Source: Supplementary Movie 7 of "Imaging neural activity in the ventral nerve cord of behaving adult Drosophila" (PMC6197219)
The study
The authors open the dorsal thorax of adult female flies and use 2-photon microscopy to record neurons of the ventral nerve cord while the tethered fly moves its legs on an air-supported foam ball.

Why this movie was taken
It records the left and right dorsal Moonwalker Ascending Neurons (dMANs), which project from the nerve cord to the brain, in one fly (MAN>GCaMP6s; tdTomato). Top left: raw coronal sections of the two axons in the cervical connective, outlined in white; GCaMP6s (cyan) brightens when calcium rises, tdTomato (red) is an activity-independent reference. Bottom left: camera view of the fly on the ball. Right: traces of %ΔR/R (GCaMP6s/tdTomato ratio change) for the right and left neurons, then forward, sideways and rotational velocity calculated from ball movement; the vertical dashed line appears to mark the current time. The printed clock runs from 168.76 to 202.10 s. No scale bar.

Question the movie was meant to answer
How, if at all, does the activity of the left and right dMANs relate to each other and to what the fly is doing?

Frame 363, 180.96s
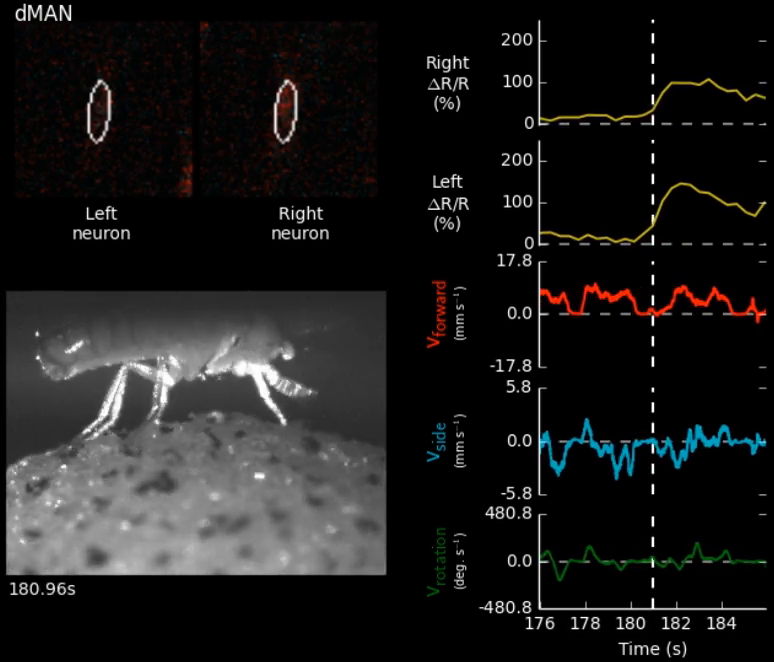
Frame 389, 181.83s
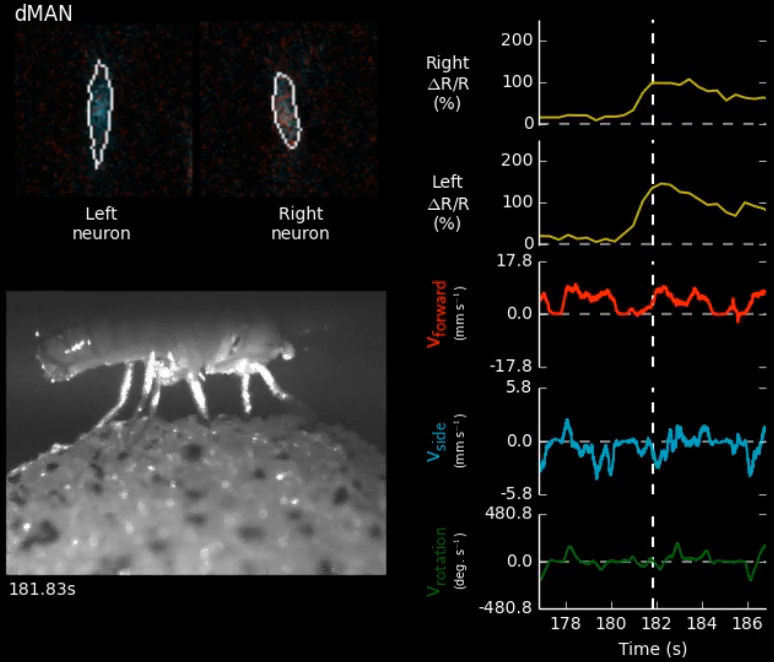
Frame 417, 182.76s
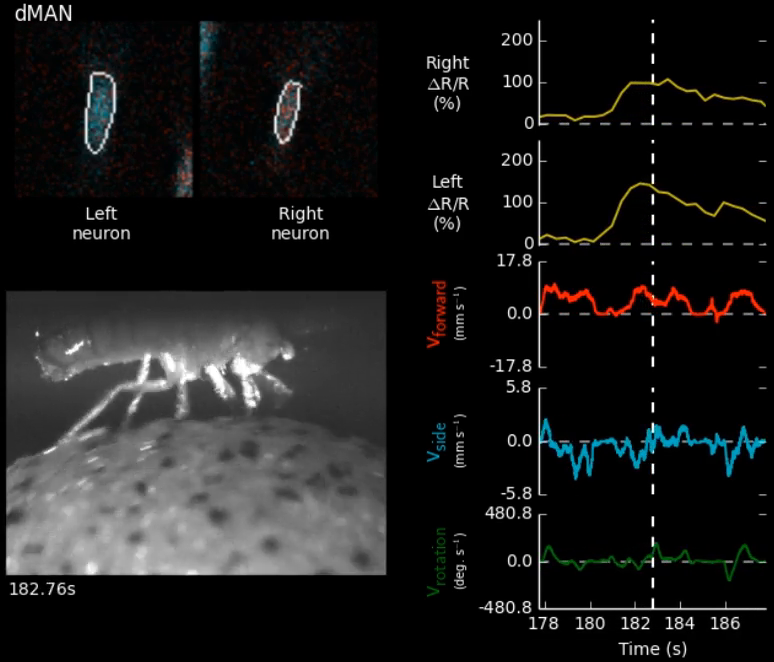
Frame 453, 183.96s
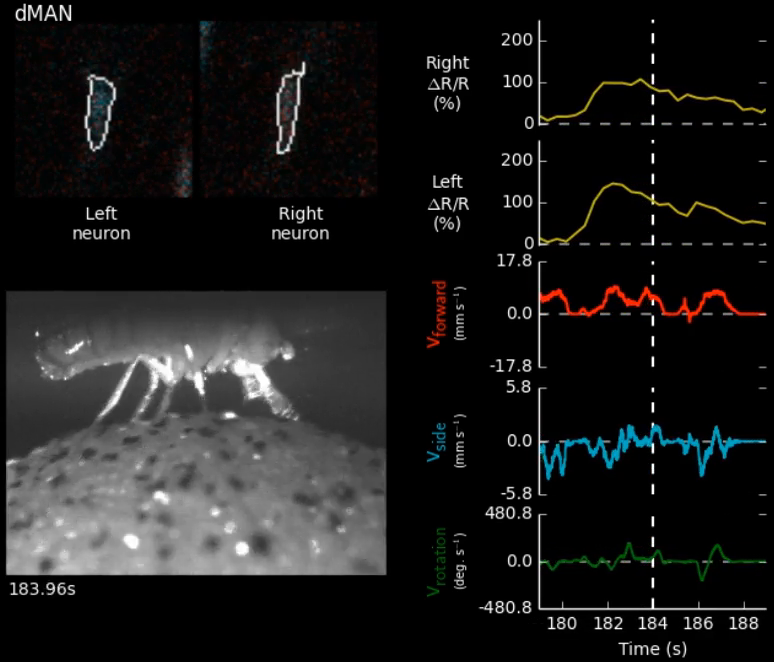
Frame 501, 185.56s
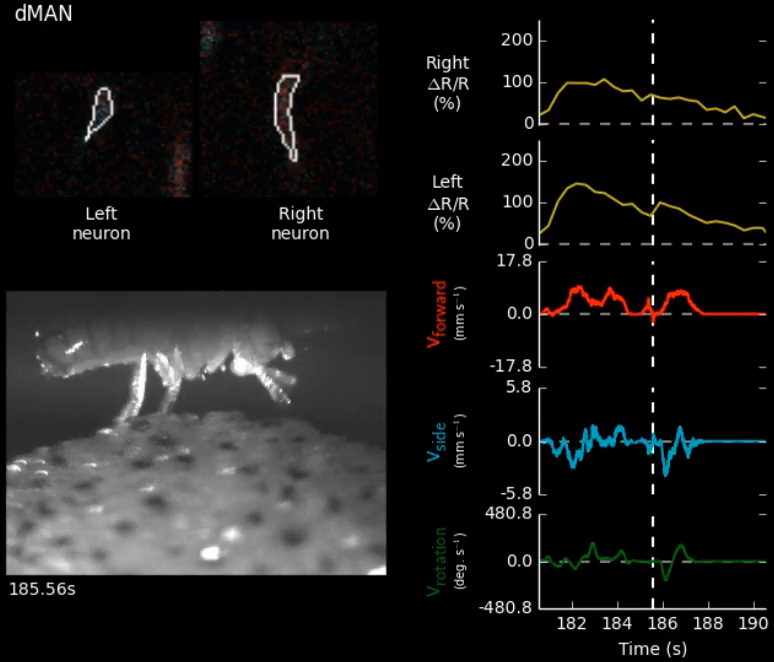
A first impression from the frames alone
The abdomen tip pushes down in both large dMAN events, further in the larger one. Frames: both big shared calcium rises (about 180.3-182.2 s and 197.4-199.4 s) coincide with drawn-in hind legs, forelegs placed ahead and a downward push of the abdomen tip (about 181.0-181.8 s and from 197.4 s, furthest near 198.1 s). The abdominal push was not seen in walking, the 177.5 s halt, the 185.6 s reversal or the 187.8-193.5 s stance. The larger push goes with the larger calcium rise. Knowledge: these cells ascend from the nerve cord, which also houses abdominal motor circuits. Inference: the pair may report a whole-body programme such as bracing, ball pushing or an ovipositor- or excretion-like action, not leg state alone. Two events in one fly, and earlier comparison with the companion movie suggests the abdomen is not required in every fly.

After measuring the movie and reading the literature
Abdomen tip protrudes during leg-push nerve signals
In one fly, both large bursts of a pair of nerve-cord-to-brain neurons come with a brief downward protrusion of the abdomen tip, but in two other flies six such bursts show no measurable tip drop, so the tip movement is an optional companion whose cause is untested.

First, what could not be tested: nobody measured push force, and these files do not show tip position against dMAN calcium over many events. The evidence is 2 of 2 large events in one fly.

The two dorsal Moonwalker Ascending Neurons carry a signal from the nerve cord to the brain. In both large calcium events of Movie 7 the abdomen tip drops, about 4 pixels and then about 10; the calcium peaks are about 142/101 % and 196/162 % left/right. Size order agrees, but two points show no scaling. In the second event a narrow tongue projects from the tip, perhaps the ovipositor, which is my inference; in the first it droops. The tip is not silent otherwise: it shifts slightly in walking at 174 s and protrudes near 202 s, in quiet stance with calcium falling.

The reader tied the tip to drawn-in hind legs. That part fails: hind legs are drawn in at least as far in 185 of 438 frames outside the events, and position is unrelated to tip drop.

In Movie 8, fly 1, which looks like the same animal, the tip drops measurably in 2 of 3 events. In flies 2 and 3 it does so in 0 of 6, with fly 3 partly obscured. Tip movement therefore is not needed for a dMAN event. In Movie 9, from the MDN line, an egg-like object at the tip tilts modestly more when the hind legs are drawn in (rho 0.36-0.39). MANs were not recorded there.

The best account, at about 50%, is that pushing or bracing sometimes recruits the abdomen and that dMANs follow the push. The authors report that flies push down with six legs at dMAN events, and later work says MANs encode pushing and backward walking. Label in Fig. 3a largely avoids the abdominal ganglion. Passive squeezing and an egg-laying or expulsion effort remain open at about 20% each; downward abdominal bending with ovipositor extension belongs to oviposition, but nothing is seen to leave. A specifically abdominal dMAN signal is unlikely, about 5%.

Order cannot be settled: drawn trace and raw axon panel disagree by over half a second, and the paper says the same of its own signals.

Fig. 3 and Supplementary Fig. 5 show calcium and ball speed, not the abdomen, and no passage found mentions it. What is new is small: in one fly, an abdominal movement accompanies a known push-related signal. Scoring the tip in all events of the five flies, and in pushes without events, would decide.

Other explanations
(1) Passive squeeze by leg thrust or body pressure in a glued, opened animal: about 20%. For: tip and push coincide. Against: leg position alone does not predict it; 202 s protrusion at rest; fly 2 shows none. Force and pressure not measured.
(2) Egg-laying, expulsion or excretion effort with bracing legs: about 20%. For: tongue-like, downward tip; 202 s protrusion without push; egg-like object with a filament on an MDN-line fly and a blob on dMAN fly 3. Against: nothing is seen leaving in Movie 7; other females with dMAN events lack it.
(3) dMANs specifically report abdominal movement: about 5%. For: 2 of 2 coincidence. Against: 6 of 6 events in flies 2 and 3 without tip drop (three of them weak evidence), the 202 s protrusion without a rise, and little label in the abdominal ganglion in Fig. 3a (low resolution, whole line).
(4) Chance coincidence or imaging artefact: about 5%. The outline itself changes; the red reference rises much less than the calcium channel, though on the left it rises somewhat in event 1. Base rate of tip drops outside this 33 s is unknown.

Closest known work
Nearest: PMC6197219 (source, passages read): same events, leg pushdown; abdomen not mentioned. PMC10076225 (Chen 2023, passages read; figures not viewed): same MAN line encodes pushing and backward walking; abdomen pose tracked, no MAN-abdomen link in the passages read. PMC4425497 (Kimura 2015, passages read): ovipositor extension, and downward abdominal bending in oviposition, driven by dsx neurons; no MANs. Not opened, search openings only: PMC10713638 (egg-laying neurons of the abdominal ganglion), PMC12222017 (connectomics). Left as new: only that, in one fly, the tip drops with the known push-related dMAN events.

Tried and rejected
'New pixel' count for Movie 8 was spoiled by the red onset square and replaced by lowest-row measures; area change in a check moved both ways, fell in fly 1 event 2, and rose in fly 2 events 2-3 and fly 3 event 3 without a lower tip, so small shape changes there are not excluded. Isolated row-64 readings before onset in a check are legs or ball touching the window. Matching Movie 8 fly 1 to Movie 7 gave no match (r 0.66-0.81 against medians 0.57-0.73), so same-animal identity is by eye. First trace reading failed on memory. Movie 9 tip against digitised forward speed was weak (r 0.11-0.19; trace clipped); its frames in a check were chosen from tip peaks, so the posture test was redone on all frames. The same test in Movie 7 found no leg-tip relation. Hind-leg position is the rearmost bright column in a row band, a crude measure blind to force and to the forelegs.

